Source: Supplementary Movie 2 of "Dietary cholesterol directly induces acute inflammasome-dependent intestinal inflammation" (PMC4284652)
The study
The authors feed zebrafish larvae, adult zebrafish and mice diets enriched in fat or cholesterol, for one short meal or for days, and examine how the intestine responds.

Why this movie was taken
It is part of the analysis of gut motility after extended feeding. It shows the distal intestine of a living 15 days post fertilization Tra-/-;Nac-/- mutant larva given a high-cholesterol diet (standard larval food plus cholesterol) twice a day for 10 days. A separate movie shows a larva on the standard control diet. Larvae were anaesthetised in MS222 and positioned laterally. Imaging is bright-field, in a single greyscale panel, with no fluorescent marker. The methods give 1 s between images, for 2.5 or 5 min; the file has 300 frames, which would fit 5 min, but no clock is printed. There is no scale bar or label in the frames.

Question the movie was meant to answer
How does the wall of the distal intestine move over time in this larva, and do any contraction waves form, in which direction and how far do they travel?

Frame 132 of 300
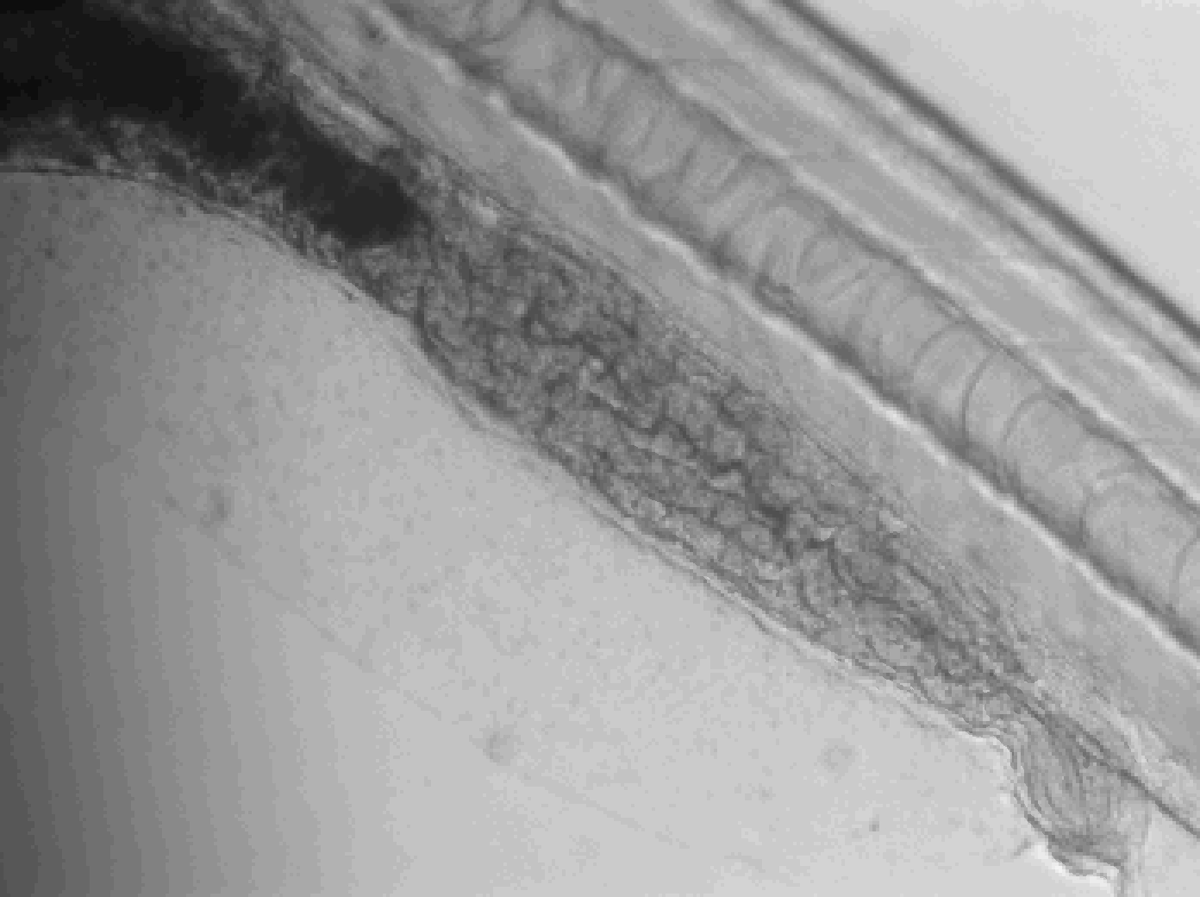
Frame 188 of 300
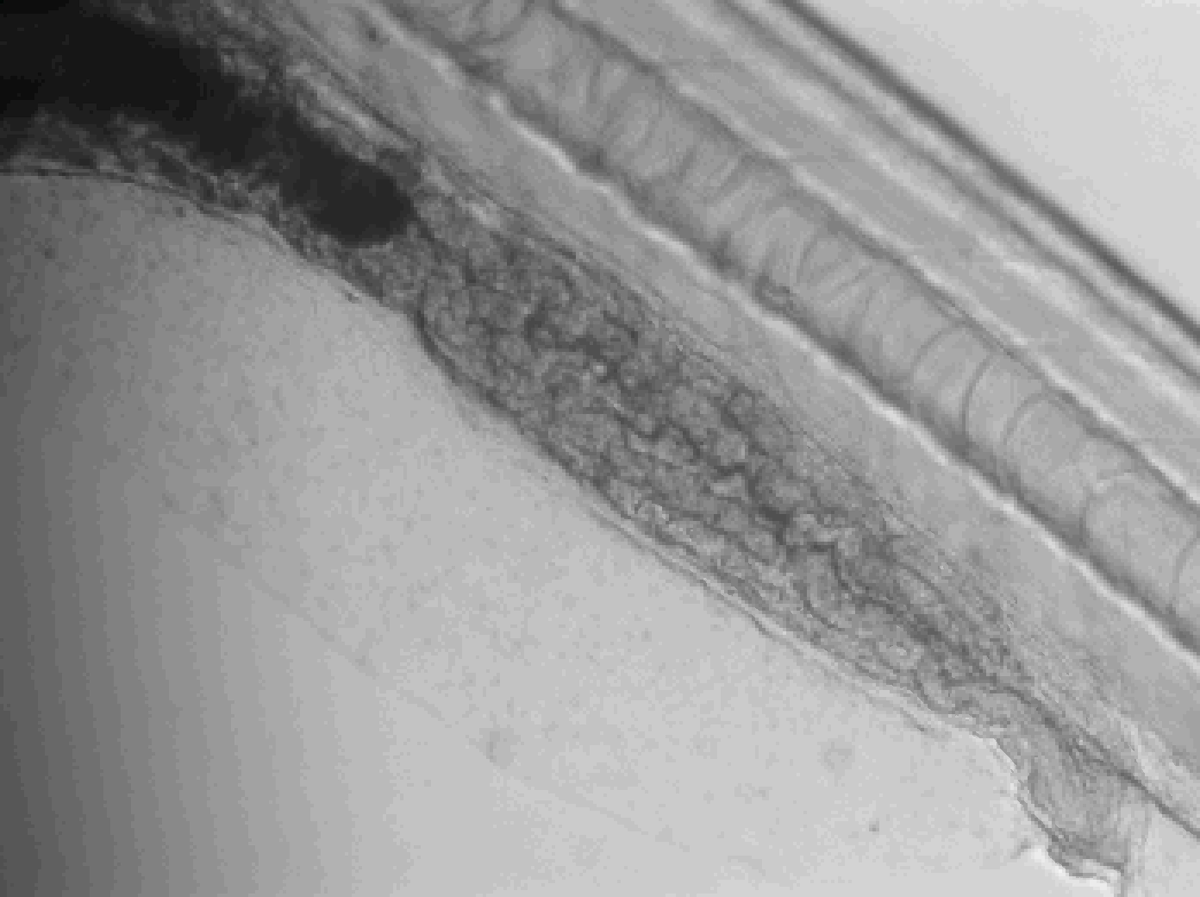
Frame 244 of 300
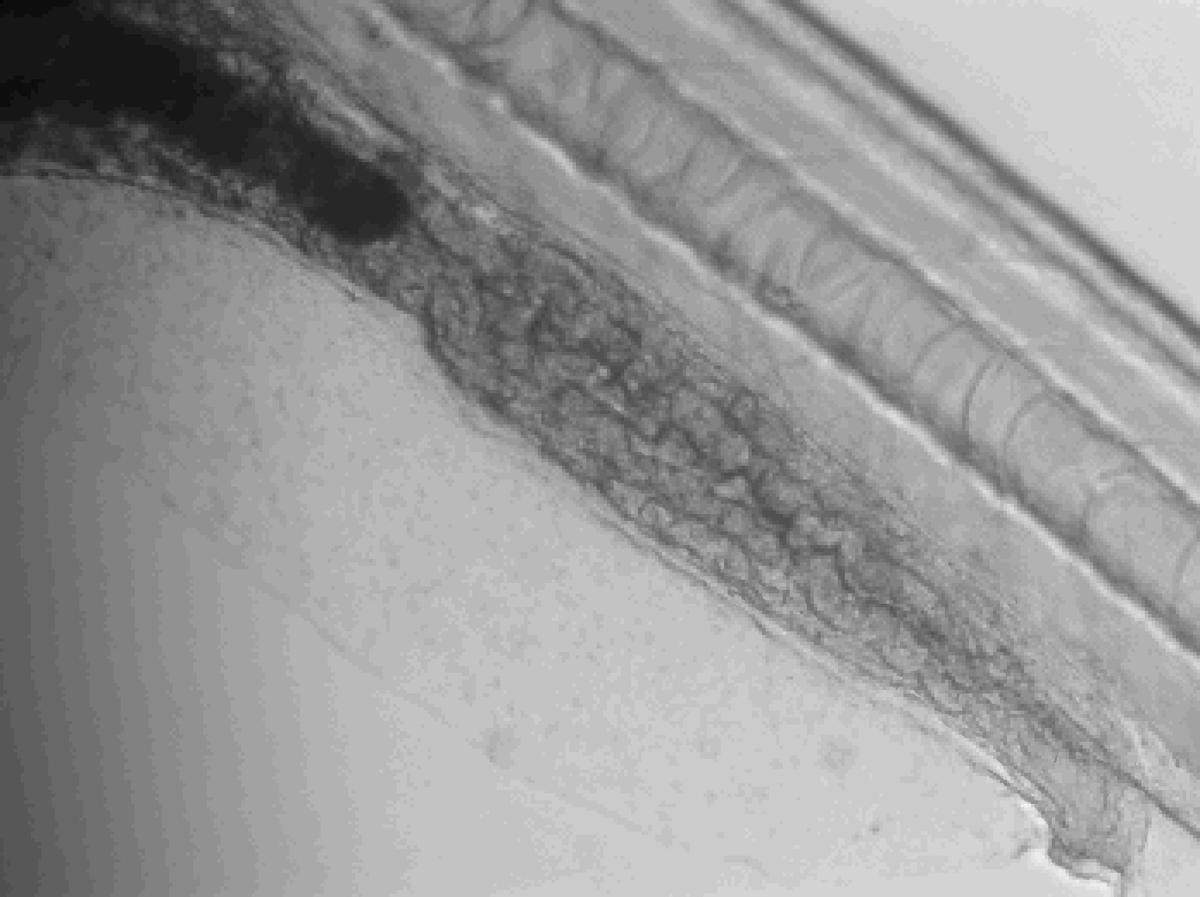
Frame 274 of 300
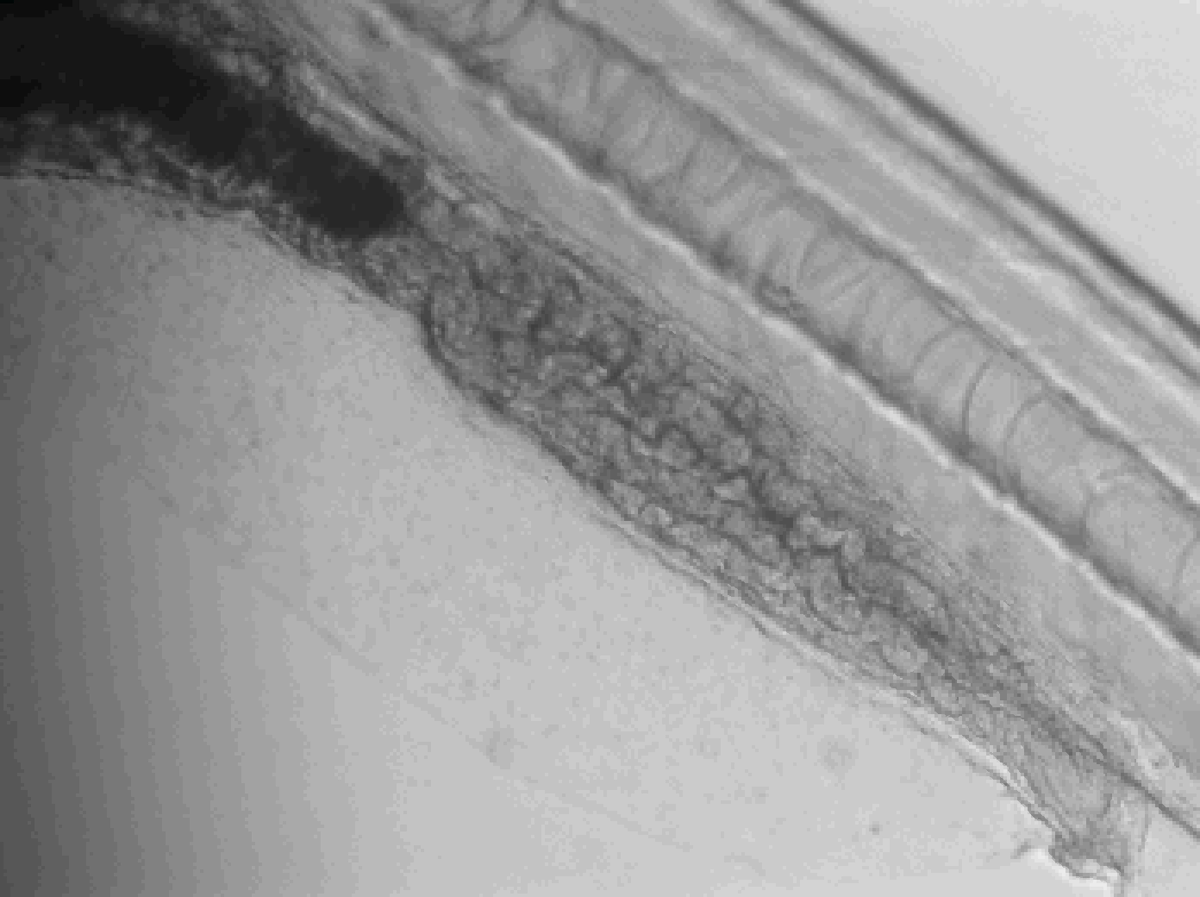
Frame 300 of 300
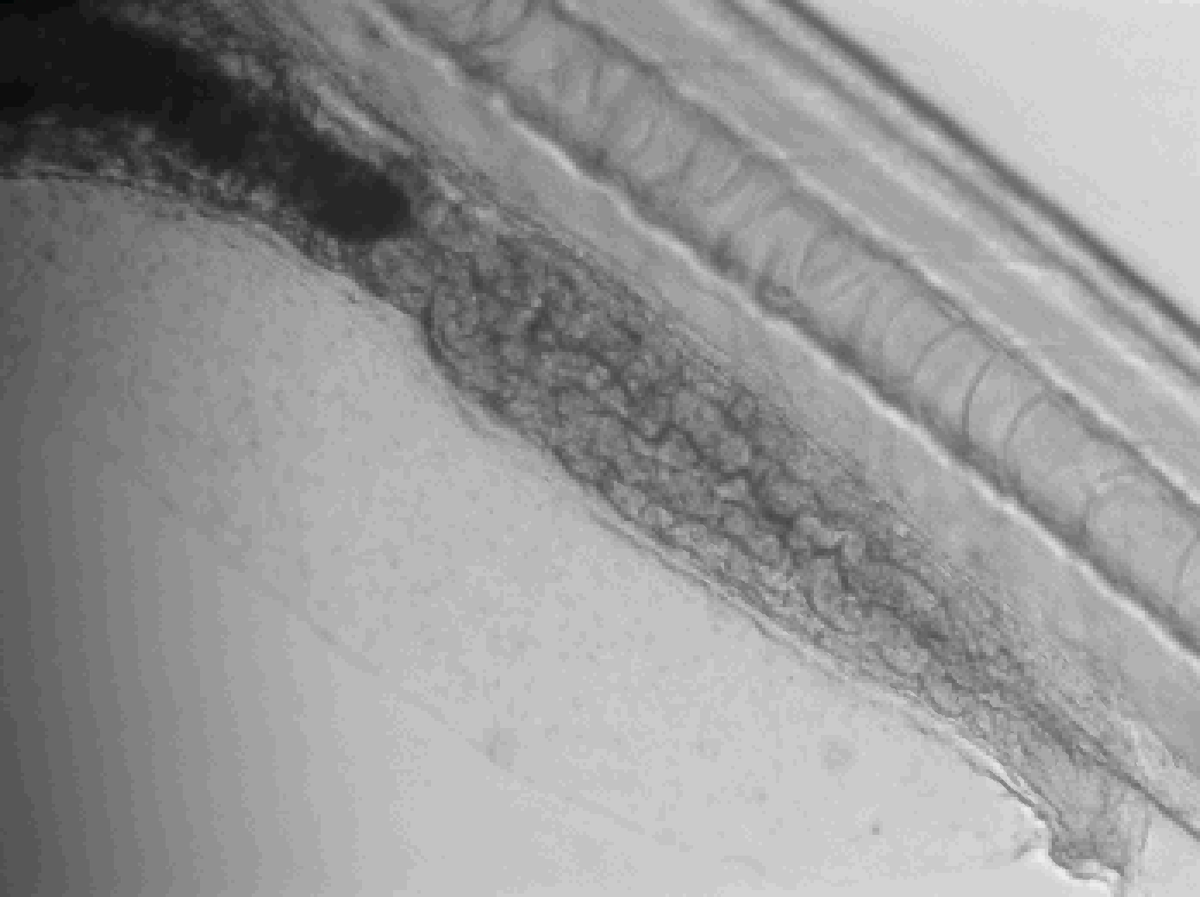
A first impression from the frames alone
The wave rhythm survives but its propagation stops at one boundary. About every 28–30 frames a shallow wave reaches the crease, then loses most of its depth within about half a gut width. Movement beyond it fades toward the vent with little added delay, which looks like passive drag rather than active propagation. Local termination with preserved pacing suggests failure of coupling, inhibition, or poor muscle response behind the junction rather than loss of the pacemaker. The earlier comparison with the control movie, where waves reach the vent, makes this notable, but one larva per diet with different gut contents cannot assign it to cholesterol.

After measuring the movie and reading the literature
Gut waves keep beating but stop halfway
In one cholesterol-fed fish larva, seven of seven regularly timed gut contractions lost most of their depth at one crease, while in the one control larva eight of eight crossed the same stretch of gut; the source paper already reports this as incomplete peristalsis.

Untested first: nothing here measures electrical or calcium activity, nerves or muscle strength, and there is one larva per diet. The cause, and any effect of cholesterol in this animal, stay open.

What is seen agrees with the first reader. In the cholesterol-fed larva, narrowing begins at the crease seven times between frames 127 and 295, at intervals of 26-30 frames. In six of seven waves a front can be followed towards the crease at 22-33 px/frame without assuming a speed. In seven of seven the wall excursion falls from 4.7-8.5 px at the crease to 0.7-1.8 px at s=550, 120 px on; in six of seven it has already halved within about 0.4 gut width. Beyond, none of seven fits a travelling front. The same fit finds eight of eight waves at 30-40 px/frame in the control larva, two of them loosely.

The folds beyond the crease move lengthwise in antiphase to the oral side in six of six waves, with no growing delay to s=900 and shrinking size. The plug tip moves orally in seven of seven. Tissue on both sides is being pushed away from the contraction, which fits passive displacement.

Several measurements go against a clean, absolute stop. The wave at frame 180 keeps 63% of its depth at s=500 and fits no front. At s=640, about one gut width on, excursion rises again in five of seven waves, arriving 5-8 frames late in four of six averaged cycles; image intensity supports only two of these. 'Surviving rhythm' means regular, not equal: the control interval is 34-39 frames.

The plug remains a serious rival. The crease sits just beyond its tip, and calcium imaging describes events starting oral to a bolus, often with a sharp boundary. The control also holds a plug, but its waves start near the tip and run away from it, so it is a weak counterexample. The paper's own cholesterol panel stops without a dark plug in view.

The main finding is the authors' own: more fish with incomplete peristalsis and shorter waves, with these two movies as examples and Fig 7c,d as the data. Premature termination is also known in ret heterozygous zebrafish, where it follows the last enteric neurons. What remains new is a finer mechanical description of one larva.

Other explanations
1) Residue plug or local mechanics sets the stopping place (about 30%; can combine with the best reading). For: the crease lies just past the plug tip (s about 400 against 430-470); calcium imaging finds strong events starting oral to a bolus, often with a sharp boundary. Against: the control larva also holds a plug and the Fig 7c cholesterol larva stops with no dark plug in view. This is weaker than I first wrote: control waves start near the tip of that plug and run away from it, so they are not shown crossing it, and contents differ.
2) Anaesthetic or recovery state as a contributor (about 10%): gut shape changes over the first 120 frames; larvae were in MS222; depth per larva unknown.
3) Distal contraction out of view (about 5%): the width measure shows the same loss, s.d. 2.6 to 0.6 px from s=430 to 550.
4) Drift or failed tracking (under 3%): drift mostly below 1 px with jumps of about 3 px late on that were registered out, and the distal folds are tracked well lengthwise.

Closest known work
PMC4284652 (opened, source): nearest; same shortened, incomplete waves on this diet. Left as new: only the timing, decay profile, passive shift and weak remnant in this one larva.
PMC5130169 (opened): ret heterozygous zebrafish with premature termination of motility waves, endpoints tightly correlated with the last enteric neurons. Same kind of stop; genetic, 7 dpf, with altered frequency.
PMC8821699 (opened): muscle calcium events oral to a bolus, often with a sharp boundary, plus a regular weaker cycle. Bears on the plug rival; no diet in the passages read.
PMC11611181 (opened): kymography of distance, interval and velocity under high-fat or glucose regimes.
PMC8209420 (opened by search words only): no match for motility.

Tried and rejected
The first speed fit searched near an expected line and so inflated its own correlations; replaced by an unguided fit, which lowered two control waves to r 0.66-0.69 and leaves the wave at 180 without a fit. The circular-shift null is uninformative for a periodic signal; no significance is claimed for the s=640 narrowing. Threshold wall tracking was patchy in the cholesterol movie. The ten-frame movement at s about 100-120 is a separate rhythm. Frames 1-60 were excluded because plug and gut shape move strongly.

